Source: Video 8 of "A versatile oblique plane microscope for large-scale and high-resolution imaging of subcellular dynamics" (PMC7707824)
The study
The authors build a light-sheet microscope that lights the sample with a tilted sheet and collects the fluorescence through the same objective. They test it on many kinds of living cells and tissues.

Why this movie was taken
It is one of the tests of fast volume imaging. The cells are primary cardiomyocytes from the left ventricle of 1- to 2-day-old Sprague-Dawley rats, in culture, loaded with the small-molecule calcium dye Fluo-3 AM (1 µM, 20 min) and excited at 488 nm. No drug or electrical stimulus is described. The single panel is a 3D rendering of deconvolved data. Green shows fluctuations in intracellular calcium; gray shows the cell boundary, calculated as the average of all imaging frames, so it is not a separate dye. One volume was taken every 0.096 s (10.4 Hz); the printed clock, in ms, runs from 0.00 to 4708.90. The file has more frames than this interval implies, so some may be repeats. Scale bar 10 µm.

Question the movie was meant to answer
Does the calcium signal in these cells change over a few seconds, and if so where and how fast?

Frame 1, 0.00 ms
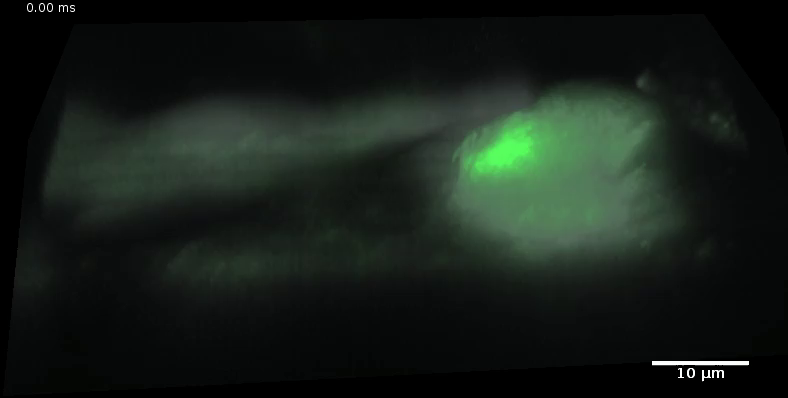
These are neonatal rat ventricular cardiomyocytes, cells that can beat on their own in culture. In heart muscle generally, an action potential opens L-type calcium channels, and the entering calcium triggers ryanodine receptors to release more from the sarcoplasmic reticulum. Calcium binds troponin and drives contraction, then SERCA pumps it back into the store and the sodium-calcium exchanger expels it. Newborn cells have few or no T-tubules and immature release sites, so calcium need not rise evenly; release can also start locally and spread as a wave from site to site. Fluo-3 brightens when it binds free calcium, and a volume every 0.096 s should separate a whole-cell transient from a travelling wave, though not resolve the briefest sparks.

At this moment calcium appears high in one part of the rounded cell, about 23 µm across: a patch roughly 7 µm long lies near the edge facing its elongated neighbours, while the rest of that cell and the neighbours are much dimmer. That argues against a uniform, cell-wide transient now. The patch is larger than a typical single spark (about 2 µm), so it is probably many release sites active together, perhaps a wave starting or fading. One frame cannot exclude a lasting pocket of concentrated dye, such as in an organelle; whether it moves or decays will tell.

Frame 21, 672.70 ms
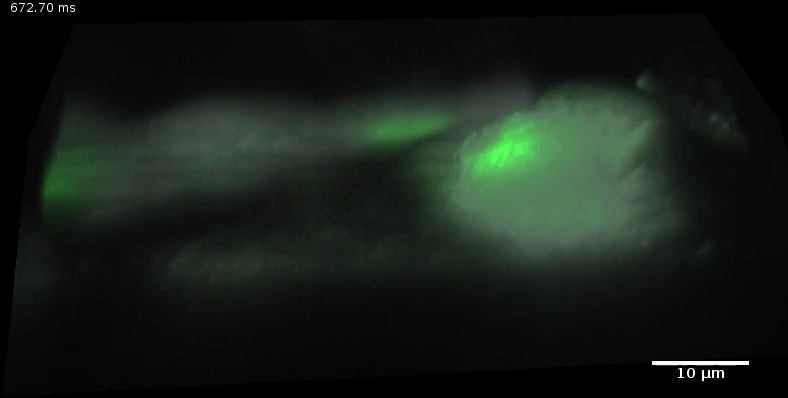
The elongated cell has started releasing calcium locally, probably as a short regenerative front. In the first 300 ms Fluo-3 shows only brief spots about 5 µm wide, each in or beside that cell and gone one volume later, as if a few ryanodine-receptor clusters fired without recruiting neighbours. At 480 ms calcium rises over about 4 µm in the streaky margin beside the rounded cell. By 577 ms that rise has spread along the margin, and the elongated cell's tapered end, about 4 µm away, brightens too. By 673 ms the margin has mostly cleared, while the tapered end's bright zone has grown to about 9 µm and its front has moved 4-5 µm farther from the rounded cell. Roughly 40-50 µm/s suits clusters triggering one another; waves in isolated ventricular cells run at about 50-100 µm/s (PMC13754233). The order suggests that the margin triggered the tapered end, through shared cytoplasm or gap junctions, but separate releases remain possible. The cell's far end also brightens, where it meets the limit of the imaged volume.

The original patch stays in place. It and the rest of the rounded cell have both dimmed by about a tenth, so bleaching of the dye is likelier than calcium removal, and a dye-rich compartment fits better than a travelling wave.

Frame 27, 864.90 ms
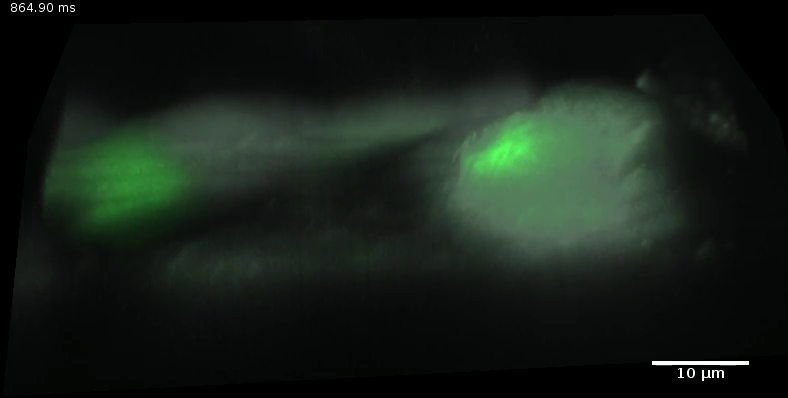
A regenerative calcium wave now travels through the elongated cell, from its far end toward the rounded cell. Between 673 and 865 ms its front advances about 5 µm per volume, roughly 50-60 µm/s. The undimmed front fits release relayed between ryanodine-receptor clusters; simple diffusion would slow and fade. The wave spans most of the cell's width, and Fluo-3 is already dimming behind it, so SERCA and the sodium-calcium exchanger are probably clearing calcium there. Because the far end meets the limit of the imaged volume, this wave may have entered from out of view rather than begun there.

The tapered-end release instead spreads faintly by 769 ms and nearly vanishes by 865 ms without crossing the cell. Perhaps too little stored calcium or too sparse a set of release sites let it fail. Separate local events, one failing, argue against a synchronous action-potential transient. The rounded cell's patch persists in place, still favouring a compartment.

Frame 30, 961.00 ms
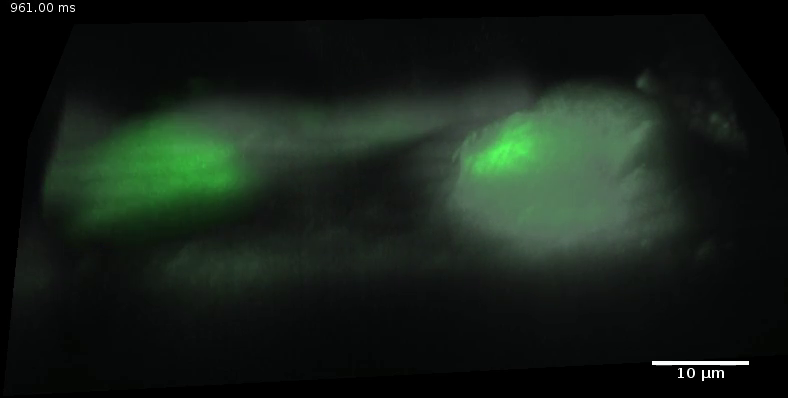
The wave keeps regenerating as it moves into the middle of the elongated cell. In this one volume step its front advances another 5-6 µm toward the rounded cell, again roughly 55 µm/s, and the leading zone is slightly brighter than before. A front that keeps its speed and gains signal over this distance strengthens the case for ryanodine-receptor clusters firing in relay, each drawing on its own local store. The brighter signal could also reflect thicker cytoplasm here.

Behind the front, Fluo-3 grades down to a dim far end, where calcium was high about 200-300 ms ago. Removal therefore follows release along the cell, probably mainly through SERCA reuptake. Faint streaks along the cell's axis may be cytoplasm between myofibrils or rows of mitochondria, but this is a guess.

The tapered end shows no clear new release, and the rounded cell's patch stays in place, unaffected by the approaching wave.

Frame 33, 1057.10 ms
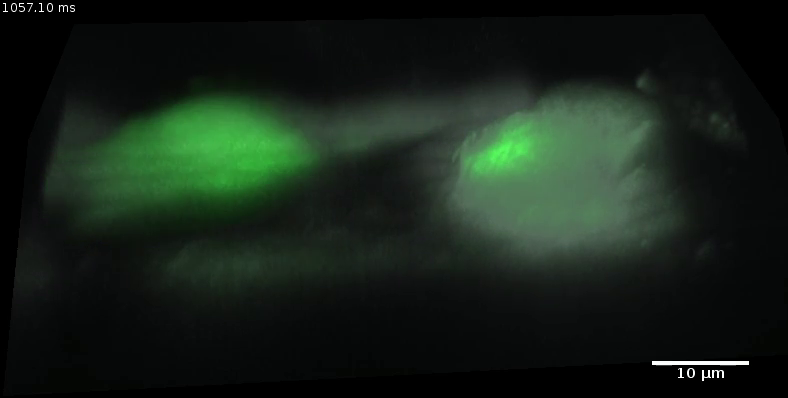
The calcium wave is still regenerating and has reached the start of the elongated cell's tapered end. Its leading tip advances about 7-8 µm in this volume step, nearer 80 µm/s than the earlier 55 µm/s. One interval cannot prove acceleration, but the front is clearly not slowing as simple diffusion would. The narrowing cytoplasm may confine released calcium and help trigger the next ryanodine-receptor clusters, or stores there may be fuller. Fluo-3 also brightens along the cell's upper flank, so release has recruited that side as well, and the front narrows to a point as the cell does.

Behind it, the far end dims further, consistent with continuing SERCA reuptake. Ahead, the faint signal left in the tapered end has faded to near baseline. That region released calcium about 400-500 ms ago, so the approaching wave will test whether its release sites have recovered. The rounded cell's patch remains in place.

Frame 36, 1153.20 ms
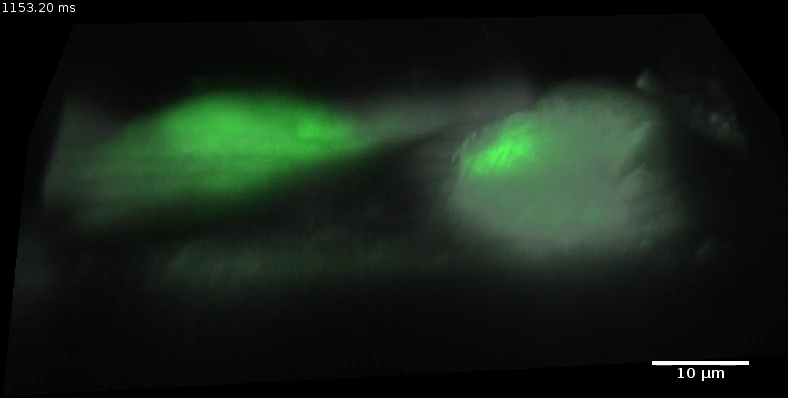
The calcium wave has entered the elongated cell's tapered end and is still regenerating there. Its tip advances about 6 µm in this step, roughly 60-65 µm/s, so the faster pace of the last step was not sustained and may have been measurement scatter. A spot about 2 µm across brightens just behind the tip. It could be a cluster of ryanodine receptors releasing strongly, or a locally fuller store, though its blocky outline may partly be compression.

The front is now following the narrowing cytoplasm, with no clear gap in release so far. The part of this end that released calcium earlier lies closer to the rounded cell and is only starting to be reached, so its recovery is still largely untested.

Behind the front, Fluo-3 falls at the far end and along the lower flank, while the upper flank, recruited later, stays bright. Clearance thus roughly follows the order of release, as expected if each region pumps back its own calcium. The rounded cell's patch stays in place, with no wave leaving it.

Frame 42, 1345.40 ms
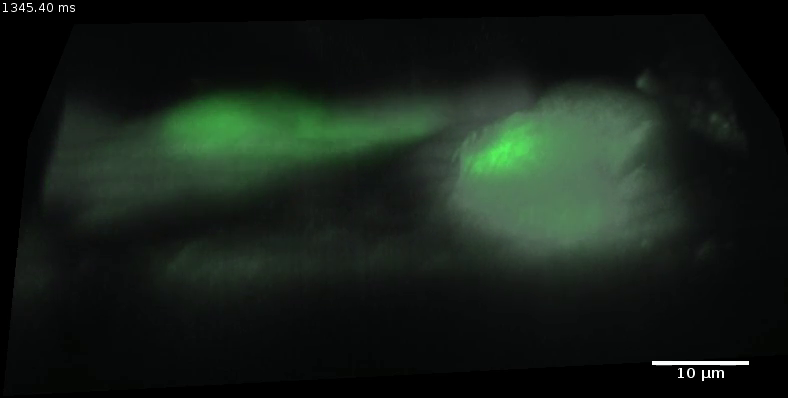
The calcium wave has run into the thin end of the elongated cell, near the rounded cell, and is slowing and weakening as it goes. Its tip advances only about 3 µm in the first volume step and about 2 µm in the second, roughly 35 and then 20 µm/s, and Fluo-3 is dimmer there than in the mid-cell front. The wave runs along the same strip of cytoplasm that released calcium about 700 ms ago, so its ryanodine receptors can probably fire again, perhaps from partly refilled stores. Thinner cytoplasm would also give less signal, and the slowing suggests that relay is giving way to diffusion.

Behind the front, calcium falls through most of the cell body, but an oval about 10 µm long stays bright. It outlasts cytoplasm nearer the tip that released later, which corrects my view that clearance simply follows release order. It may be the nucleus: in rat ventricular cells nuclear calcium decays about half as fast as cytoplasmic calcium, because it must leave through pores and lacks the fastest removal routes (PMC6373492).

The rounded cell's patch persists. The faint brightening near its lower margin is too weak to call transmission.

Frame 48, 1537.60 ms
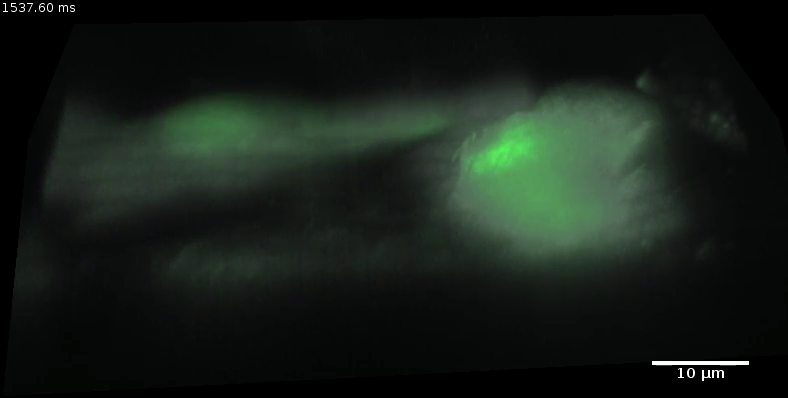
The rounded cell has now begun its own calcium release, while the elongated cell recovers. By 1442 ms Fluo-3 reports a zone about 7 µm long in the rounded cell's interior, about 5 µm inward from the faint rise of the volume before, so these may be neighbouring sites rather than one growing spot. One volume later the zone has dimmed by a fifth while widening to 9-10 µm, its limit moving only 1-2 µm toward the edge that faces the elongated cell. That is too slow and too faint to show a relay between ryanodine-receptor clusters; calcium diffusing from the first release, perhaps with a few more clusters firing, fits as well. Because calcium rises inside first, a direct handoff of the neighbour's wave at the contact looks unlikely, though a fast electrical or out-of-view trigger remains possible. The persistent patch is not where this release starts.

In the elongated cell, the wave stops at the thin end, its tip barely advancing. Calcium falls toward baseline across the body, probably mainly through SERCA. The oval dims too but remains visible longest, which supports a nucleus without proving it.

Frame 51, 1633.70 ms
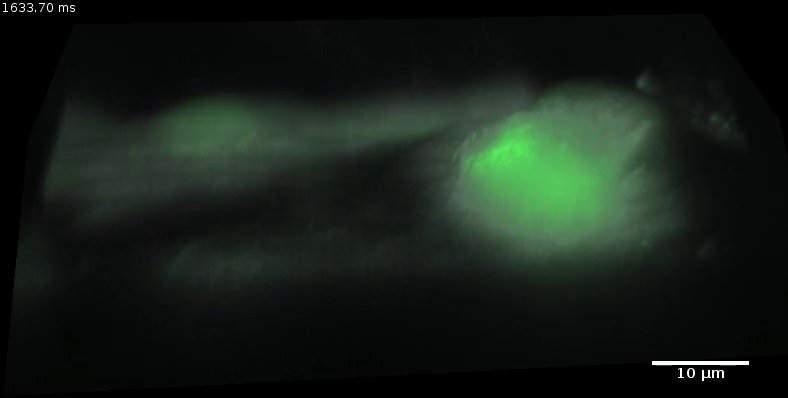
The rounded cell's calcium release has now become regenerative. Fluo-3 roughly doubles across an interior zone about 12 µm wide, far more than the previous volume's fading glow could supply by diffusion, so many more ryanodine-receptor clusters have probably fired. The limit of raised calcium advances about 5 µm toward the side away from the elongated cell, roughly 50 µm/s, and 3-4 µm toward the upper side, but under 1 µm toward the lower margin and the elongated cell. The wave is therefore lopsided at first, perhaps because release sites are denser or stores fuller on that side. The smooth, central signal could also include a nucleus filling with calcium through its pores, or reflect the thicker middle of the cell.

The rising signal merges with the persistent patch, yet the patch itself hardly brightens. Its dye may be near saturation, sealed in a compartment, or in a part of the cell that this release does not reach.

The elongated cell's thin end falls nearly to baseline, while its oval lingers, still consistent with slower nuclear clearance.

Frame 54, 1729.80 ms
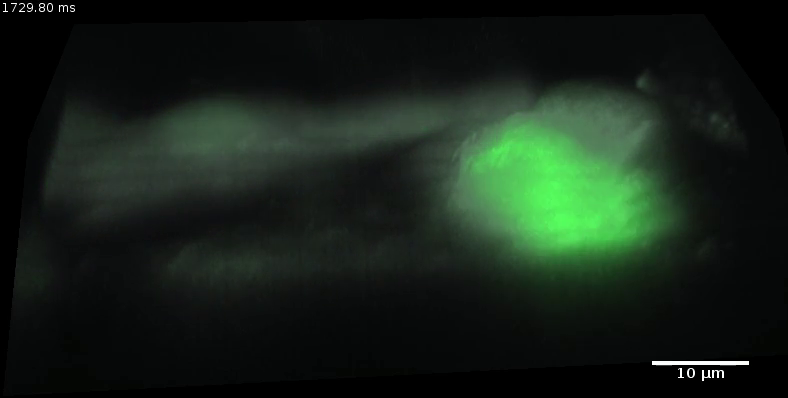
The rounded cell's calcium wave is now sweeping through its outer and lower parts. In this one step Fluo-3 brightens to the lower margin and toward the side away from the elongated cell, where the limit of raised calcium advances about 5-7 µm, roughly 50-70 µm/s. The lower margin, which the wave had barely approached a volume ago, is now recruited as strongly as the interior, while the limit facing the elongated cell moves only about 2 µm. Such uneven spread fits ryanodine-receptor clusters that must be triggered in turn. The signal is also brighter and more textured than the earlier smooth glow, which suits cytoplasmic release between myofibrils and makes nuclear filling less likely as the main source.

Calcium also rises around the persistent patch, which now barely stands out. The upper, outer part of the cell stays dim behind a fairly sharp border; it may not yet have been recruited, or may belong to an overlapping cell.

In the elongated cell, the oval falls close to baseline, so its slow clearance is nearly complete.

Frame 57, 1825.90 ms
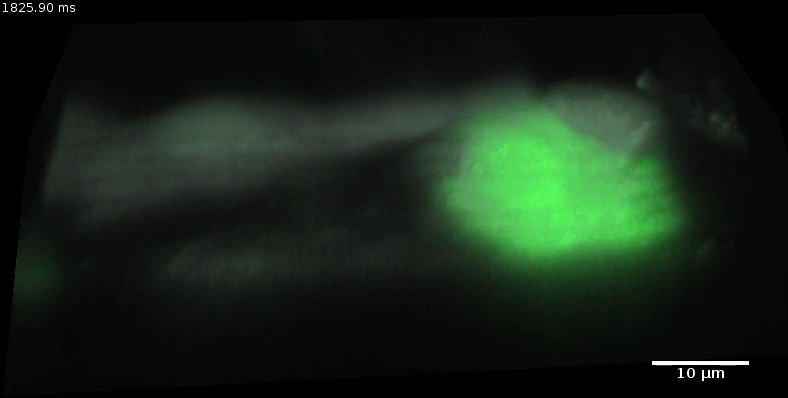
The rounded cell's calcium release has now recruited nearly all of its main body. Fluo-3 brightens through the rim facing the elongated cell, which was dim one volume ago; the limit of raised calcium advances roughly 3-4 µm there (about 30-40 µm/s) and also moves toward the upper margin. The opposite side brightens too, though its edge gains only 1-2 µm, probably because release has reached the cell boundary. Outward filling from the interior fits ryanodine-receptor clusters recruiting one another. The centre barely brightens further, so release there may be near its peak, or the dye or display near saturation.

The upper, outer cap stays dim behind a sharp border even with high calcium alongside it, favouring a separate, overlapping cell over cytoplasm merely awaiting recruitment. The persistent patch is lost in the surrounding signal.

The elongated cell shows no new wave, and its oval is almost at baseline. A faint rise at the far, lower limit of the volume may be another cell starting its own release.

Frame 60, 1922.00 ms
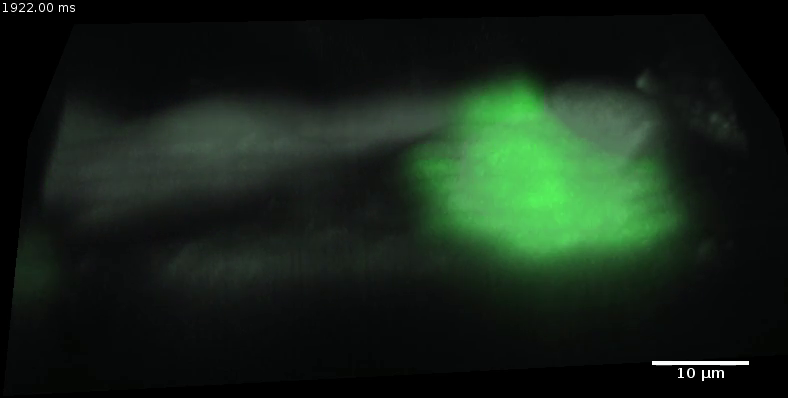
The rounded cell's wave is now filling its last margins while its interior has stopped gaining calcium. In this step Fluo-3 brightens strongly in the upper lobe beside the cap and in a streaky fringe facing the elongated cell. The limit of raised calcium advances roughly 3-4 µm in both places, about 35-40 µm/s, so these margins are recruited about 500 ms after release began inside. The lobe becomes nearly as bright as the interior, which fits fresh release from local ryanodine-receptor clusters better than calcium merely diffusing outward. The fringe's streaks may be cytoplasm between myofibrils; this is the same margin that released calcium on its own at 480 ms.

The side away from the elongated cell, reached earlier, dims by about a quarter, probably as SERCA uptake begins to outpace release. The cap stays dim although calcium now runs along more of its border, strengthening the case for a separate cell.

The elongated cell's thin end touches or overlaps the active lobe yet shows no clear new wave. It may still be recovering, or be too weakly coupled. Its oval is now essentially at baseline. The faint signal at the far, lower limit has not grown, so it remains unconfirmed as another release.

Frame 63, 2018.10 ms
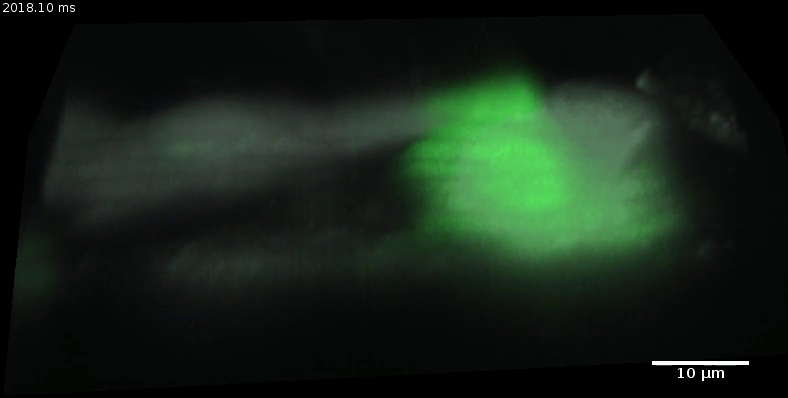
The rounded cell is now clearing calcium from the regions that released first, while release continues to move toward the elongated cell. Fluo-3 falls across the lower margin and the side away from that neighbour, probably as SERCA uptake outpaces release. In the same step, the upper lobe and streaky fringe brighten, and raised calcium reaches about 3 µm further, roughly 30 µm/s, over the elongated cell's thin end. This could be the wave crossing into that cell through gap junctions, or a thin part of the rounded cell lying over it; further advance along the thin end would favour crossing.

As the surrounding cytoplasm dims, an oval about 10 µm long stays bright with a defined edge, much like the elongated cell's lingering oval. It is probably a nucleus losing calcium slowly, so I discounted a nuclear contribution too readily.

A faint spot appears in the elongated cell's body, possibly local release, but one volume cannot confirm it. The cap remains dim.

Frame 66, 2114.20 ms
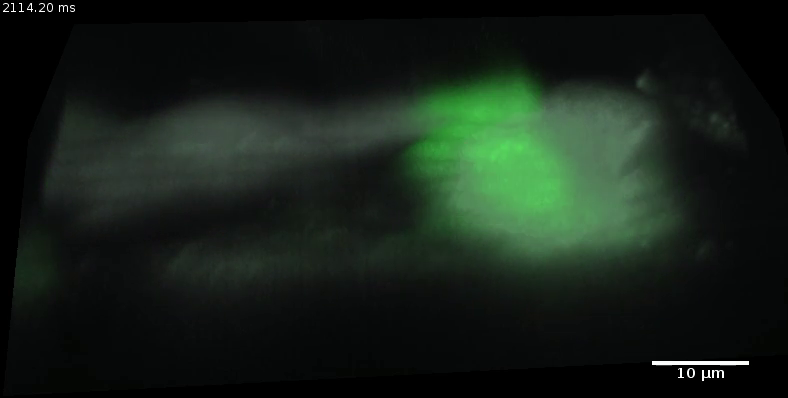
The rounded cell is now mostly in recovery, with the decline following roughly the order in which its regions released. Fluo-3 falls further along the lower margin and the side away from the elongated cell, probably because SERCA uptake now exceeds release. The late-recruited upper lobe has begun to dim too, first near the cap, leaving the highest cytoplasmic calcium toward the elongated cell.

Raised calcium extends only about 1 µm further over that neighbour's thin end, against about 3 µm in the previous step. Just behind this limit, however, Fluo-3 still rises by a third or more, so release is continuing there rather than simply fading. The slow limit weakens the idea of a wave crossing through gap junctions; a thin, overlapping edge of the rounded cell, or a stalled wave, fits better for now.

The oval dims slightly but stands out more as surrounding cytoplasm clears, supporting a nucleus that loses calcium slowly. Small bright spots at its upper edge may be the original patch re-emerging. The faint spot in the elongated cell has gone, so it never became a wave.

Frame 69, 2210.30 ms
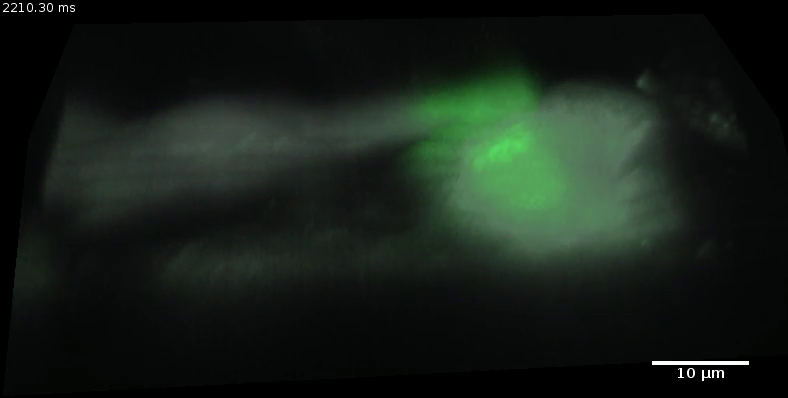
The rounded cell is now clearing calcium almost everywhere, and its release has paused at the elongated cell's thin end. Fluo-3 falls in the upper lobe and streaky fringe, the last regions recruited, while the lower margin and outer side are already close to baseline, probably through SERCA reuptake with help from the sodium-calcium exchanger. Over the neighbour's thin end, raised calcium dims behind a tip that keeps its level but advances less than 1 µm. That further weakens the idea of a wave crossing through gap junctions, though a stalled or failed entry cannot be excluded.

The oval dims too, but more calcium remains in it than in nearby cytoplasm, as expected for a nucleus that drains slowly.

Along its upper edge, the original patch re-emerges, about 6-7 µm long and in its old place. Having outlasted a whole release cycle, it is probably dye in a compartment beside or above the nucleus, rather than a release site. The faint signal at the volume's far, lower limit fades, so no wave has entered from there.

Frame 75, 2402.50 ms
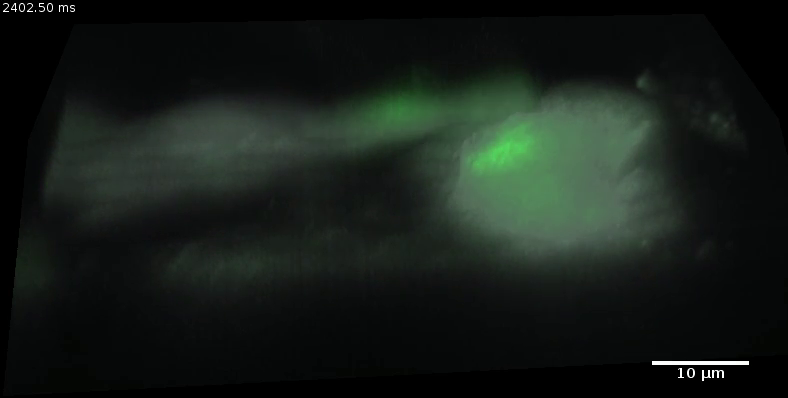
Raised calcium is now moving along the elongated cell's thin end from the side of the rounded cell, opposite to the earlier wave. In the first step a spot 3-4 µm across brightens strongly there while the lobe behind it dims, so fresh release is likelier than simple diffusion. The limit of raised calcium advances about 3-4 µm in that step, roughly 35 µm/s, then 2-3 µm, but the peak barely moves and Fluo-3 fades as it broadens. The spread that paused at 2210 ms has therefore resumed, though weakly.

This release runs about 2.5 µm toward the upper flank from the strip that carried the first wave. It may thus lie in a different part of the elongated cell, or in a process of another cell overlapping it. The lobe looks continuous with the thin end and is separated from the rounded cell by a sharp edge, so the two may share cytoplasm. Either way, crossing through gap junctions is possible but unproven. Too few ready release sites, or low stores, could explain the weakening.

In the rounded cell, the fringe and probable nucleus drain toward baseline, while the persistent patch stays in place, again suggesting compartmentalised dye.

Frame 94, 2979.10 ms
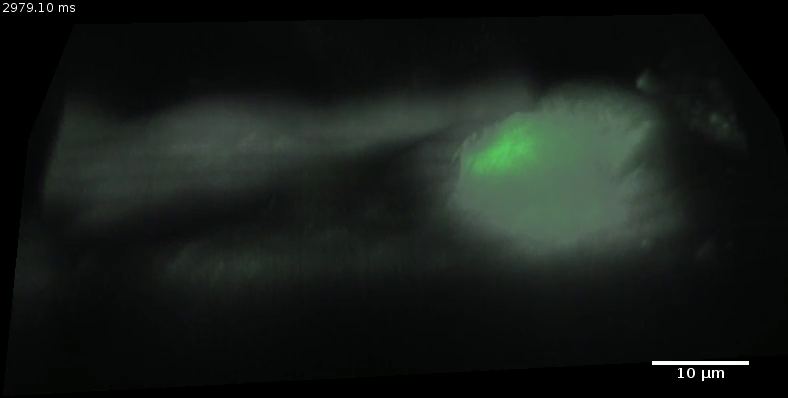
Both cells have returned close to rest, and the release in the elongated cell's thin end has failed. Fluo-3 there dims at the next volume and is close to baseline within about 200-300 ms, without its front reaching the cell body. Release was probably too weak to trigger the next ryanodine-receptor clusters while removal, mainly by SERCA, continued; low stores or refractory receptors could both explain this. The original trigger, including any gap-junction input, remains unresolved.

At 2787 ms a spot about 3-4 µm across brightens within 1 µm of the failed front's peak, and is gone one volume later. It is probably a brief local release, such as a small cluster of sparks, that recruited no neighbours. Release sites there may therefore fire again about half a second after their last release, before the region can support a wave. A fainter, elongated rise beside the tapered end's lower edge at 2883 ms is equally brief.

The rounded cell's probable nucleus finishes draining, long after most nearby cytoplasm cleared. The patch keeps its place but has faded by over 40% since the start, in step with the resting signal around it. Bleaching of trapped dye would do this, further favouring a compartment.

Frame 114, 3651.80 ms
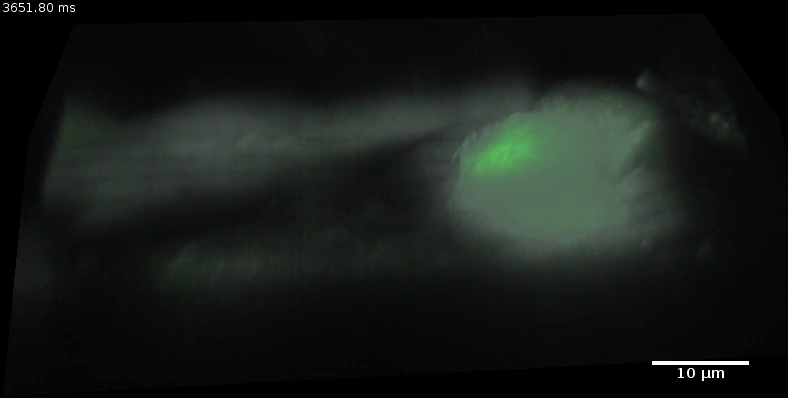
Both cells are now in a quiet phase broken by brief local releases that do not become waves. In the rounded cell, a zone about 5 µm across brightens at 3556 ms in the lower interior, on the side away from the elongated cell, and is gone one volume later. Being wider than a typical spark, it was probably several ryanodine-receptor clusters firing together and then failing to recruit neighbours. It lies about 4 µm from the zone where this cell's release first stood out about 2 s earlier, so release sites in this region may be especially excitable, though two events cannot establish that.

In the elongated cell, Fluo-3 rises faintly along the lower flank near the far end at 3267 ms, then in a spot about 2.5 µm across in the thin end at 3364 ms. That spot sits within 1 µm of the one at 2787 ms and of the failed front's peak, so the same cluster of receptors has probably fired repeatedly, about 0.5-0.6 s apart, without starting a wave. The flank and thin-end events are too far apart to be one travelling front. Too few clusters may be firing together.

A faint rise in the lower neighbouring cell at 3652 ms needs another volume to confirm. The persistent patch stays fixed while fading slowly with the cell around it.

